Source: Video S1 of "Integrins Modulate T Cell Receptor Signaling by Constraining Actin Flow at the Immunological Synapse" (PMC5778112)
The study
The authors let T cells (the Jurkat human T lymphoma line and primary human CD4+ T cells) settle and spread on coated surfaces that imitate an antigen-presenting cell. They film the actin network at the contact face and test whether adding integrin ligands (ICAM-1, VCAM-1) to a T cell receptor stimulus alters actin dynamics and signalling.

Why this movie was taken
It is the condition without integrin ligand. Jurkat cells stably expressing GFP-actin (green, labels actin) spread on glass coated with anti-CD3 antibody (OKT3) alone, which engages the T cell receptor complex. Single panel, live spinning disk confocal; each frame is a rendered stack of three planes 0.25 µm apart near the coverslip. The methods give one stack every 1-2 s for 4 min, starting 3-5 min or later after cells were added; the exact interval for this file is not stated. Playback is 20× real time. No clock is printed. Scale bar 10 µm.

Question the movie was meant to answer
How does actin move across the contact area when only the T cell receptor is engaged, and does its speed or direction depend on position in the cell?

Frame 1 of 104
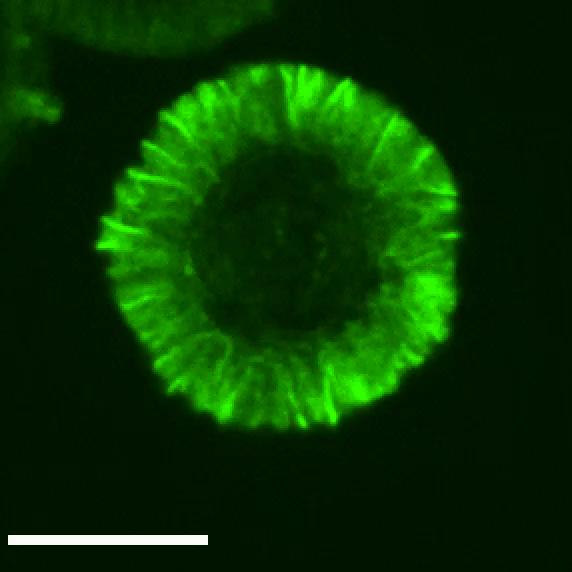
This Jurkat T cell has flattened against anti-CD3 as it would against an antigen-presenting cell, and is already well spread, about 18 µm across. From other work, CD3 engagement activates Lck and ZAP-70, and signalling through LAT, SLP-76 and Vav turns on WAVE2 and Arp2/3, which build branched actin at the cell edge, while formins add straighter filaments. Polymerization pushing against the membrane, with myosin II contraction further in, normally drives the network centripetally, carrying receptor microclusters with it; filaments are disassembled near the centre.

GFP-actin shows that architecture here: a ring roughly 4 µm wide, richest toward the margin, surrounds an actin-poor centre about 9 µm across. Radial bundles or small folds run inward from a finely scalloped edge, with denser patches between some of them, suggesting uneven local assembly. A few curved filaments at the ring's inner border may be bundles bending into the arcs that myosin II organizes, but myosin is unlabelled.

The near-circular outline suggests signalling all around the contact, without a polarized front. One frame cannot show flow. The test is how fast and in which direction actin moves from edge to centre when no ICAM-1 or VCAM-1 is present to couple it, through integrins, to the surface.

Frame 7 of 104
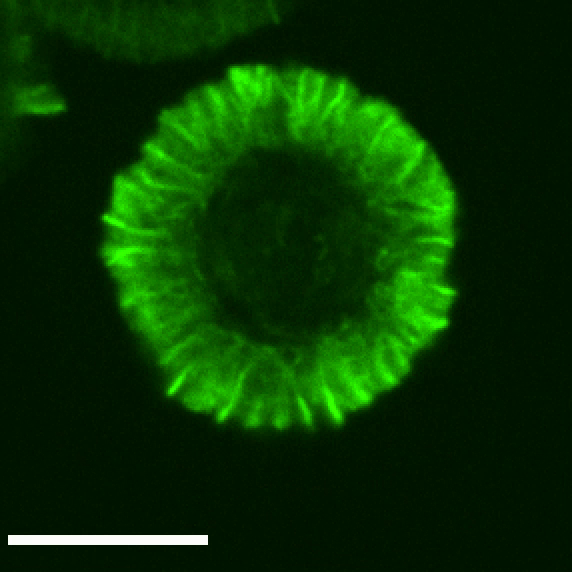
The cell keeps building actin at its margin while the whole ring flows inward. In the outer ring, fine GFP-actin texture shifts centrally by about 0.15-0.17 µm per stack all around the contact, or roughly 0.08-0.17 µm/s if stacks are 1-2 s apart. It travels close to 1 µm over this interval while the outline stays within about 0.3 µm, so assembly at the edge must nearly replace what leaves. Arp2/3-type branching against the membrane would produce this; in other work on Jurkat cells, flow came mainly from actin polymerization rather than myosin II (PMC6898998).

One sector began actin-poor almost to the edge. GFP-actin now fills it from the margin inward to about 2 µm, leaving the dim gap only in the inner part of the ring, as fresh network moving centrally should. On the opposite flank, a dense patch also extends deeper into the ring.

Many radial bundles stay recognizable at nearly the same angle, so the movement runs mostly along them. Faint curved filaments persist along the ring's inner border, and the centre stays actin-poor, consistent with filament disassembly nearby.

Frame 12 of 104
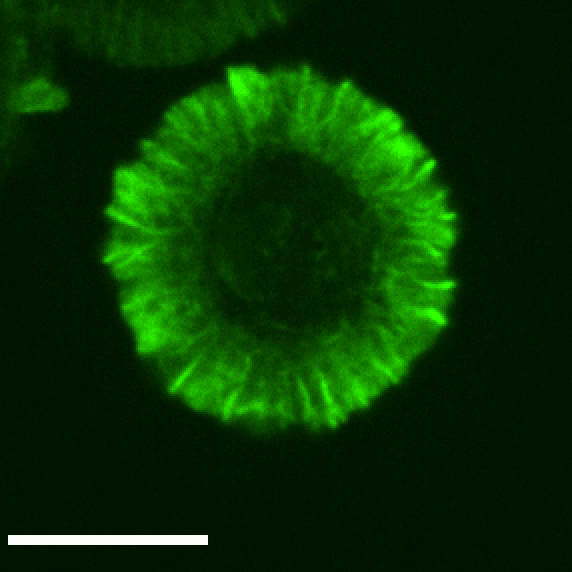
The cell is renewing its actin ring in local patches around the margin, while its overall outline holds. On one flank, GFP-actin builds up steadily into a dense patch at a margin that was dim, probably a new burst of Arp2/3-driven branching. On the opposite flank, a broad dense region becomes concentrated closer to the edge, and a short, actin-rich spike appears beside it. The deep patch noted earlier thins at its inner end, suggesting that filaments there disassemble or move on without equal replacement.

Centripetal flow continues throughout the outer ring at about 0.16 µm per stack. It is easiest to follow where several bright foci sat at the edge: a band now lies about 0.5-1 µm inside, with a fainter fringe beyond it. Five stacks of flow would carry actin about 0.8 µm, so transport of older network, with new assembly behind it, explains this better than a band forming in place. Two neighbouring bundles also shift sideways by roughly 0.4 µm, so motion is not purely radial.

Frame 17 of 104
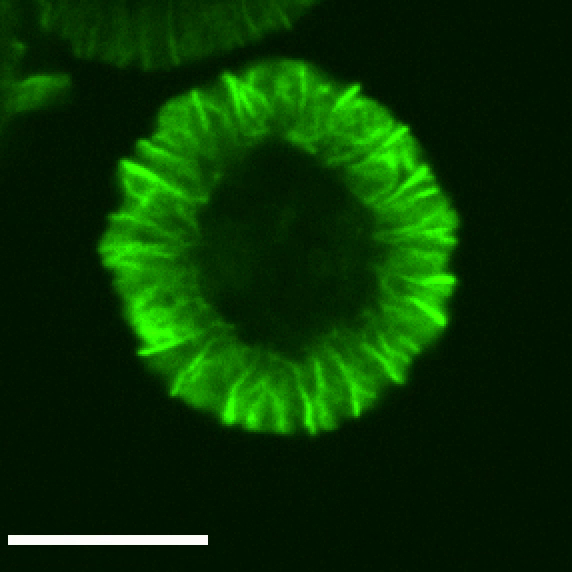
The clearest progress is at one stretch of margin, where the cell keeps assembling actin while older network apparently moves inward. The band noted earlier just inside the edge shifts about 0.5-1 µm toward the centre, and GFP-actin fills the dim fringe behind it, then resolves into converging bundles. That sequence favours centripetal flow over a band formed in place. On the adjoining flank, the dense patch stays near the margin and a sharp actin spike forms along its side, probably by bundling, as its angle holds.

The ring-wide change is harder to credit to actin. Within two or three frames radial bundles sharpen everywhere, the inner border becomes crisp, and the central filaments fade. The neighbouring cell's bundles sharpen at the same time, so a focus shift is the likelier cause. The lost arcs therefore should not be read as disassembly, and the apparently bundled ring may have been there all along. The outline remains nearly unchanged.

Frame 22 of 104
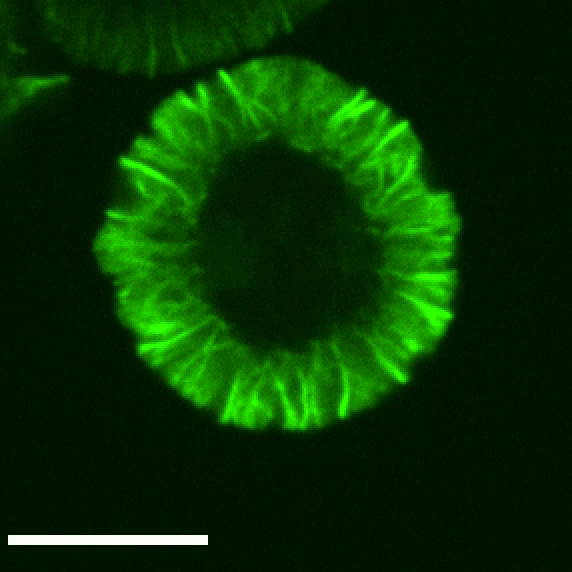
The cell is now remodelling its margin in opposing local steps, protruding in some sectors and withdrawing in others, while its overall spread area holds. On one flank, a broad actin-filled lobe advances slightly as the edge beside it draws in by roughly 0.5-1 µm, leaving a notch, and the bundles that reached that stretch of edge now lie further inside. Across the cell, beneath a prominent bundle, the margin also loses actin and a small side branch shifts inward. Where assembly outpaces inward flow the edge should advance, and where it lags, flow or contraction should pull the edge back; myosin II could contribute.

Bundles are also short-lived and mobile. One gives way to diffuse meshwork at a smooth edge, another gains a parallel partner while its inner end extends centrally, and one on a quiet stretch drifts sideways by about 0.6 µm. Other bundles barely move or shift the opposite way, arguing against rotation of the whole cell.

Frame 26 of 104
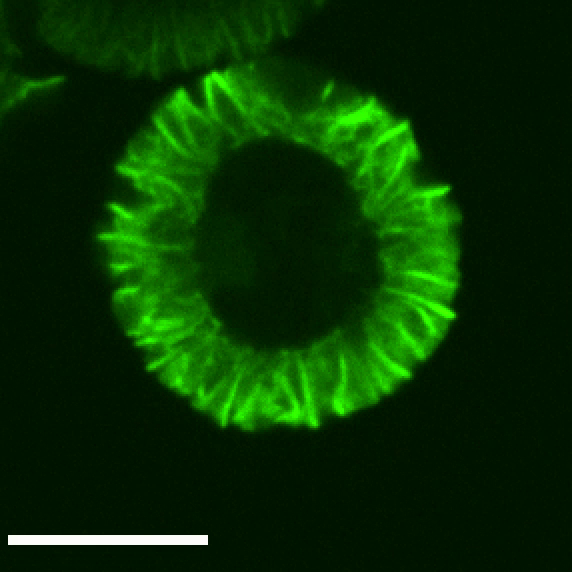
In the sector facing the neighbouring cell, GFP-actin vanishes from the outer ring, probably because the thin edge there lifts or otherwise leaves the imaged planes. The outer micron dims almost all at once, and the boundary then sweeps inward at about 0.4 µm per stack to leave a gap of about 2 µm, with a band along the ring's inner border. The rest of the ring keeps flowing at about 0.12 µm per stack, so inward transport after a stop in assembly could not empty the edge this fast. A faint haze still reaches the old outline, so the membrane has probably stayed extended. In other work, the Jurkat lamellipod on anti-CD3 ruffles in and out of a thin optical section (PMC4956410). Rapid local disassembly is the alternative, and a change of focus may contribute because the centre darkens too.

A short isolated spike appears at the emptying edge and persists, so linear bundles or folds stay visible where the meshwork does not. The lobe that had advanced likewise loses meshwork and leaves separate spikes. Nearby, two bundles converge at their outer tips into a V.

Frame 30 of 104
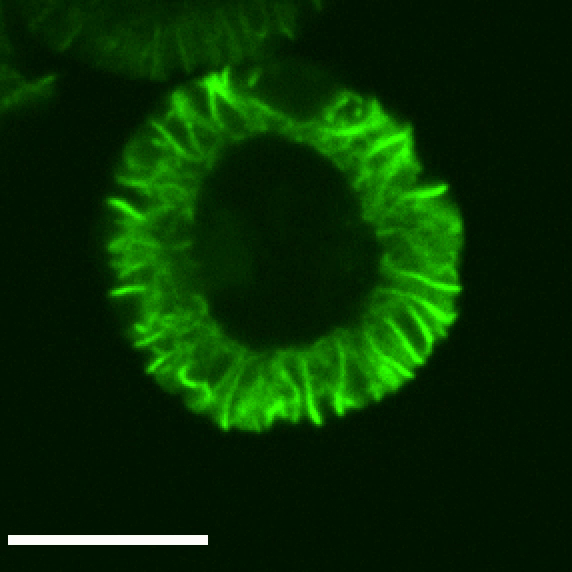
The actin-poor zone in the sector facing the neighbouring cell still deepens and widens, but now slowly. Its boundary moves about 0.5 µm inward over four stacks, close to the 0.11-0.12 µm per stack measured around the ring, so network drawn centrally without visible replacement could explain this part. Radial bundles sharpen all around meanwhile, so a focus change may also be hiding flat actin near the edge. The remaining band thins to about 1 µm against an inner border that hardly moves. Beside it, a bright actin streak shifts about 0.8 µm centrally, somewhat faster than its surroundings.

The isolated spike does not simply stay behind: it moves inward and becomes part of a small actin loop just outside that streak. New assembly on a membrane fold could make such a loop, but this is a guess.

On the opposite flank, a kinked bundle appears and curls into a hook, perhaps buckling under uneven flow or myosin contraction. Elsewhere along the margin, one protruding bundle withdraws about 0.5 µm, while neighbouring spikes stand out more sharply as surrounding meshwork fades.

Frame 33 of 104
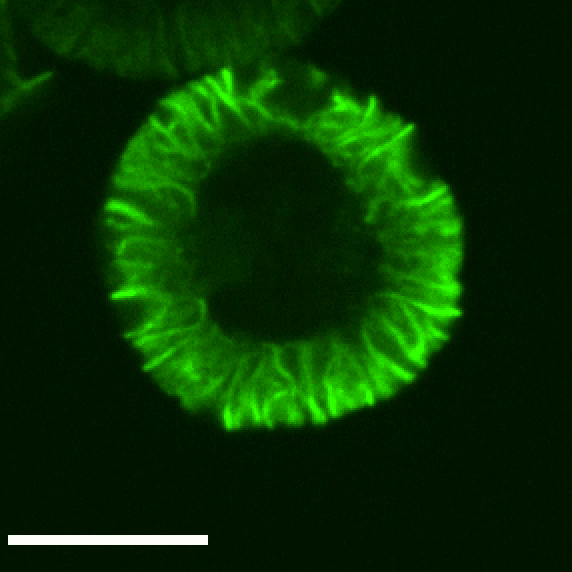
GFP-actin starts to return along margin that had emptied, including the sector facing the neighbour. There the spike grows into a branched structure linking the edge to the ring, and a small patch reappears at the old outline across the gap. Starting at an outline that never moved, this is what renewed assembly on an extended membrane would look like. The band at the inner border meanwhile thins to a thread, as continued inward flow would leave it.

In the last step, however, other dim stretches brighten together, and on a neighbouring flank meshwork fills out to a smooth edge. Ring texture moves inward only its usual 0.1 µm in that step, so no time was lost; the focus probably changed, and some of the returning actin may simply have come back into the imaged planes.

Away from the gap, a bright marginal fold becomes an arch and moves inward about 0.4 µm, with fresh actin filling in outside it, as centripetal flow predicts. The hook breaks down into a diffuse patch, so any buckling was brief. Two bundles join at their outer ends, probably by zippering together.

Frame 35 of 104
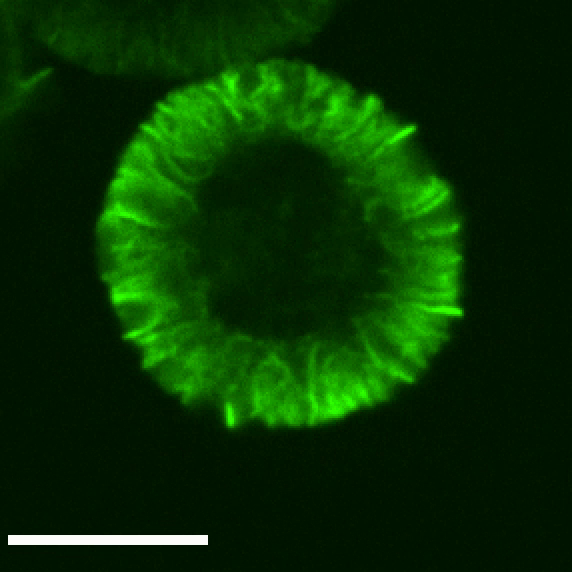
Actin reappears across the sector facing the neighbour too fast for new polymer to have flowed in from the edge. The marginal patch and branched structure first broaden, as local assembly would make them, but then GFP-actin covers nearly the whole 3 µm gap in one step. At the ring's present flow of about 0.13 µm per stack, carrying new network that far would take some 20 stacks. Assembly throughout the gap is possible, but much of this meshwork was probably present all along in a flat edge outside the imaged planes. Bundles soften into meshwork around the ring at the same moment, the neighbour's blur too and the centre brightens, so focus has returned toward that layer. The earlier dimming is therefore weak evidence for a pause in assembly.

The thread along the inner border gives way to small cup-shaped curves, probably loops joining neighbouring bundles. Elsewhere, actin refills the dim rim on one flank and partly fills a notch between two bundles, which focus may exaggerate. The opposite margin loses meshwork, leaving one short spike standing alone, and fading loops and folds are likewise weak evidence for disassembly.

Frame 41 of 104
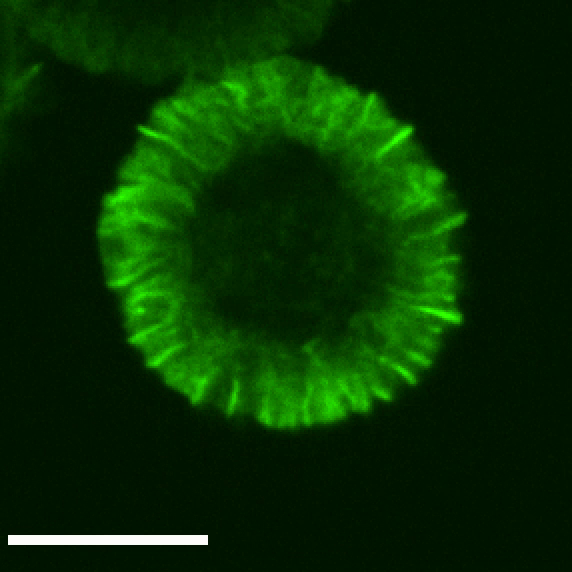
The cell keeps its ring flowing centripetally at about 0.14 µm per stack, and two discrete actin structures can be followed within it. The isolated spike on the margin opposite the neighbouring cell moves steadily inward: its outer tip by about 0.6 µm and its inner tip by about 1 µm, so it also lengthens or merges with actin there. On an adjoining flank, a focus appears near the edge and travels inward about 0.7 µm while a rounded loop closes around it. At 1-2 s per stack, flow is roughly 0.07-0.14 µm/s, close to the 0.1 µm/s reported at the Jurkat cell edge (PMC4956410).

At the inner border, a long radial bundle bends at its inner end into a short hook, perhaps where slowing flow or myosin-driven arcs deflect it. Elsewhere a bundle lengthens and protrudes slightly, so the edge is still assembling actin, while several new spikes emerge from fading meshwork.

The sector facing the neighbour stays filled, and no actin-poor band travels in from its margin. Had assembly stopped there for about ten stacks, a gap over 1 µm wide should be moving inward now, so its network was probably hidden rather than missing.

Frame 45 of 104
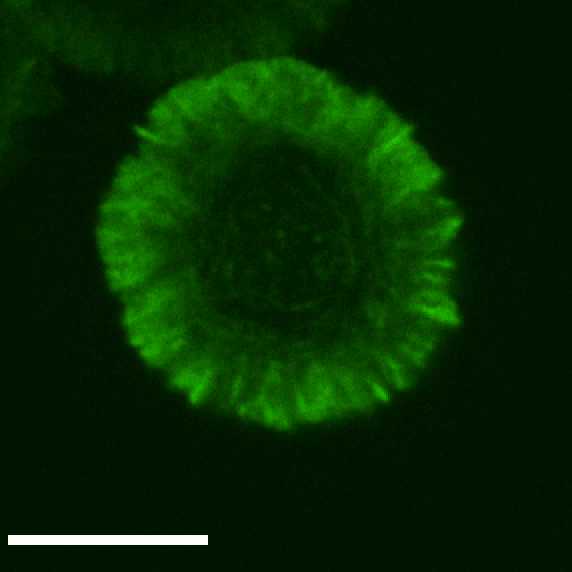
The cell's actin-poor centre proves not to be empty. Thin curved filaments come into view about 3-3.5 µm from the middle, inside the ring and running parallel to its inner border, along with small actin foci nearer the centre. In other T cell studies, formin-built filaments are swept inward and organized by myosin II into such arcs, whose contraction helps drive inner flow; myosin is unlabelled here. These arcs sharpen in place, so their speed cannot be read yet.

Bundles soften around the whole ring at the same time, and the neighbour's blur too, so a focus shift probably revealed the arcs. Since bundles sharpened earlier as the centre faded, the two probably occupy slightly different heights, the bundles perhaps being membrane folds above the arcs. The ring's inner border therefore need not be where all filaments end, since some network may continue into arcs.

Actin also partly fills a notch beside the isolated spike, suggesting continued local assembly, while the overall outline holds.

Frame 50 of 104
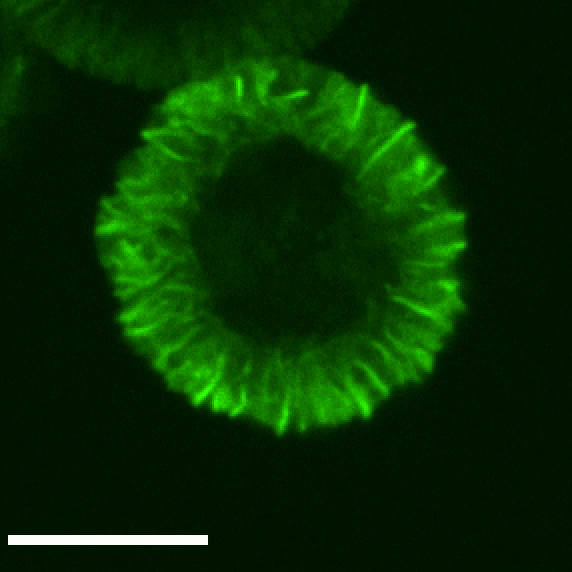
The cell keeps assembling actin at its margin while older bundles move centrally, and two can now be followed. On the flank that carried the row of short spikes, a slanted bundle slides about 1 µm along its own axis with both ends moving, while GFP-actin occupies the edge outside it. The isolated spike on the opposite flank also appears to move inward by up to 1 µm as a parallel spike forms at the margin. Both are near the flow of about 0.15 µm per stack measured around the outer ring. A small lobe of edge advances about 0.4 µm nearby.

The centre behaves differently. While its foci are visible they do not move measurably, and texture near the arcs creeps inward at 0.04 µm per stack or less, so flow slows steeply between ring and centre, provided foci and arcs report the network.

The foci then dim as bundles sharpen all around, another probable focus change rather than disassembly. In the same stacks, part of the margin facing the neighbouring cell dims again, leaving spikes inside a faint outline. Because the timing coincides, this may be a flat edge leaving the imaged planes rather than a lapse in assembly.

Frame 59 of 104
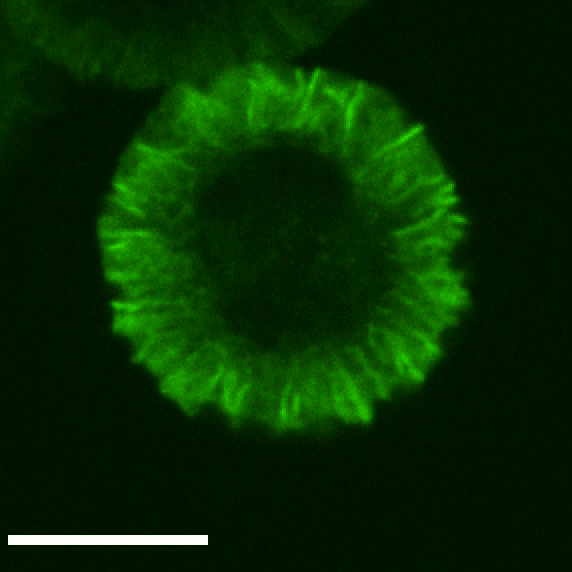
The cell fills the sector facing its neighbour with GFP-actin again, while an adjoining stretch of margin runs short. In the first, radial spikes extend to the old outline, the slanted spike moves inward and merges with or gives way to a branched bundle, and meshwork fills most of the gap. Central foci return over the same stacks, so a focus change probably contributes and this recovery is not clean evidence for restarted assembly.

The adjoining stretch is a better case of a real lapse. A dense patch there leaves the edge and ends up about 1 µm inside, with a dim rim of actin outside it. That is near the pace of the ring's flow, about 0.13 µm per stack, so older network probably kept moving while polymerization at the rim fell behind. Why assembly should falter there is unclear.

On the flank beyond, the patch opens around a small actin-poor hole, then closes into meshwork. The bundle that slid inward on the opposite flank disappears, so bundles can be lost before reaching the centre. Bundles soften in the last frames as faint central foci brighten further, again probably partly a focus change.

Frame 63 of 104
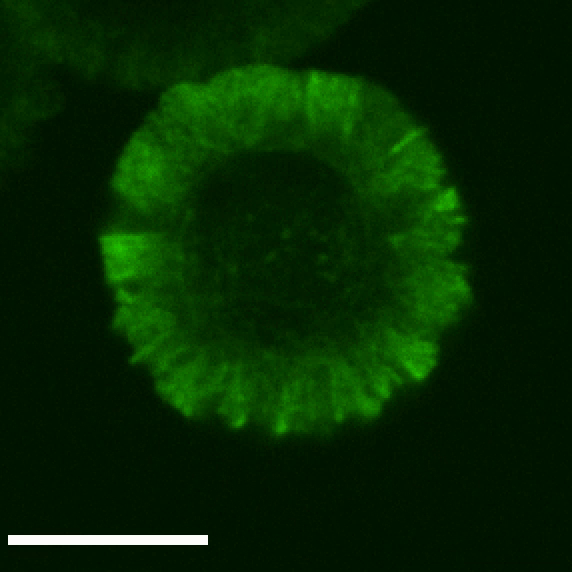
The cell keeps its actin ring turning over while the centre stays nearly still. Small actin foci sharpen near the middle and hold position to within about 0.1 µm, whereas ring texture moves inward by about 0.15 µm in every stack. Flow is therefore fast in the ring and absent or very slow among the foci. However, the foci may be anchored to vesicles or receptor clusters rather than carried by the network, so they give the weaker half of the comparison.

At one margin, the spikes bordering a strong radial bundle blur into a rounded patch beside an actin-poor wedge. Just across that bundle, parallel bundles merge into a dense block at the edge. Local differences in Arp2/3 activity could produce such neighbours, but bundles soften around most of the ring as the neighbouring cell blurs and the foci brighten, so a focus change probably explains much of the loss of detail. The spikes need not have dissolved.

The sector facing the neighbour stays filled to a smooth edge. It does so while the foci remain sharp, that is, while the imaged planes lie near the flat layer of the contact.

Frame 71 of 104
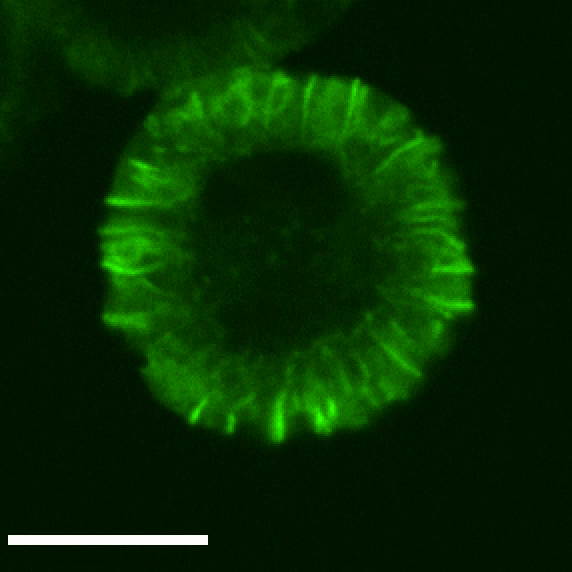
The cell keeps moving older actin inward from the margin while the centre stays nearly still. On one flank, a slanted bundle shifts centrally, by about 0.5 µm at its outer tip and 1 µm at its inner end, as GFP-actin meshwork fills in outside it. The outer ring as a whole flows at about 0.15 µm per stack, yet a central focus moves less than about 0.2 µm over the same interval. This fits fast flow in the ring and slow flow inside, though foci may not report network movement.

New assembly is again local. Opposite the neighbouring cell, a marginal focus becomes a bright bundle about 2.5 µm long, and a V-shaped pair builds up beside it. Two spikes on an adjoining flank protrude slightly, while another stretch of edge withdraws about 0.6 µm.

Bundles sharpen everywhere, including in the neighbour, and the rounded patch resolves back into bundles, so focus contributes. The sector facing the neighbour partly loses its marginal actin at the same time, leaving inset spikes and loops; focus alone might account for that.

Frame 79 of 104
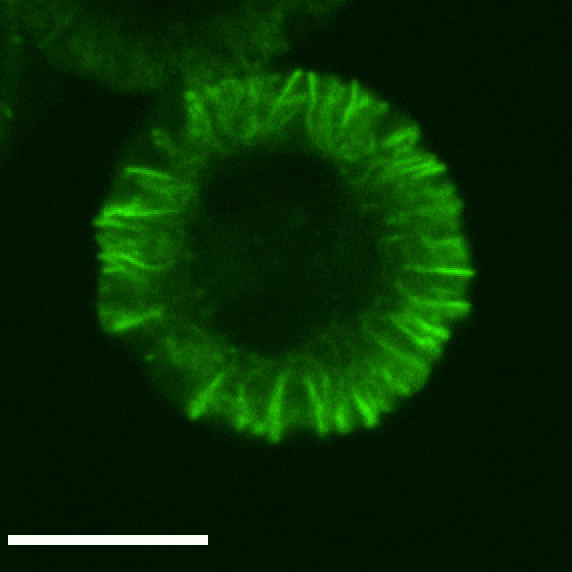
The cell now lets assembly lapse in a sector well away from its neighbour, and the network there drains inward. A dense GFP-actin meshwork reaching the edge retreats steadily, its outer border moving about 1 µm centrally and leaving only haze and one small focus near the old outline. That is 0.12-0.15 µm per stack, matching the flow in the rest of the ring and reaching successive depths in order, so this is centripetal flow after polymerization stops rather than a sudden change of imaged depth. The sector facing the neighbour is emptying again too, but a lapse elsewhere makes contact with that cell an unlikely requirement.

Beside this clearing, two bundles extend inward with their outer ends almost fixed; one roughly doubles to about 2.5 µm. Polymer added at the tip and carried inward by flow could do this, as could bundling of nearby meshwork. On the opposite flank, several new bundles form at the margin outside the slanted one, whose outer part fades, while the edge there withdraws by about 0.2-0.5 µm.

The central foci fade as bundles sharpen, probably a focus change, so they no longer report on central flow.

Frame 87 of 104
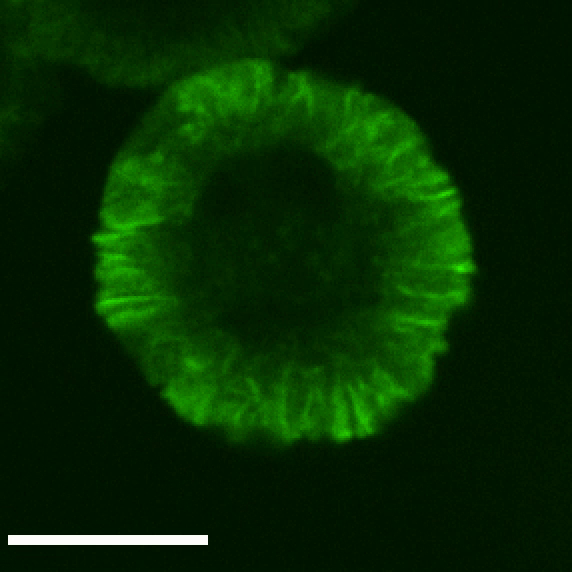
The cell restarts actin assembly in the sector that had just drained, so this lapse is reversible. GFP-actin meshwork gradually fills the gap to a smooth outline over several stacks, and a dense lobe then spreads along and slightly past the margin beside it. Meanwhile the small focus left near the old edge becomes a faint streak and moves inward by about 0.8 µm before it blends into the network. Ring flow over the interval is about 0.12 µm per stack, so inward movement continues while new polymer replaces what leaves. Central foci return slowly over the same stacks, so focus may add to the filling.

The sector facing the neighbour also recovers, and its edge advances, probably by renewed Arp2/3-driven branching. The contact grows overall: averaged around the free margin its radius increases by nearly 0.2 µm, most of it on the flank opposite the neighbour, where the edge gains up to 0.4 µm. Edge assembly is therefore slightly outpacing inward flow.

One long bundle kinks sharply where it meets the inner border, then its inner micron fades, perhaps bent by slowing flow or arc contraction and then disassembled. Bundles soften as the foci return, so focus contributes to that fading.

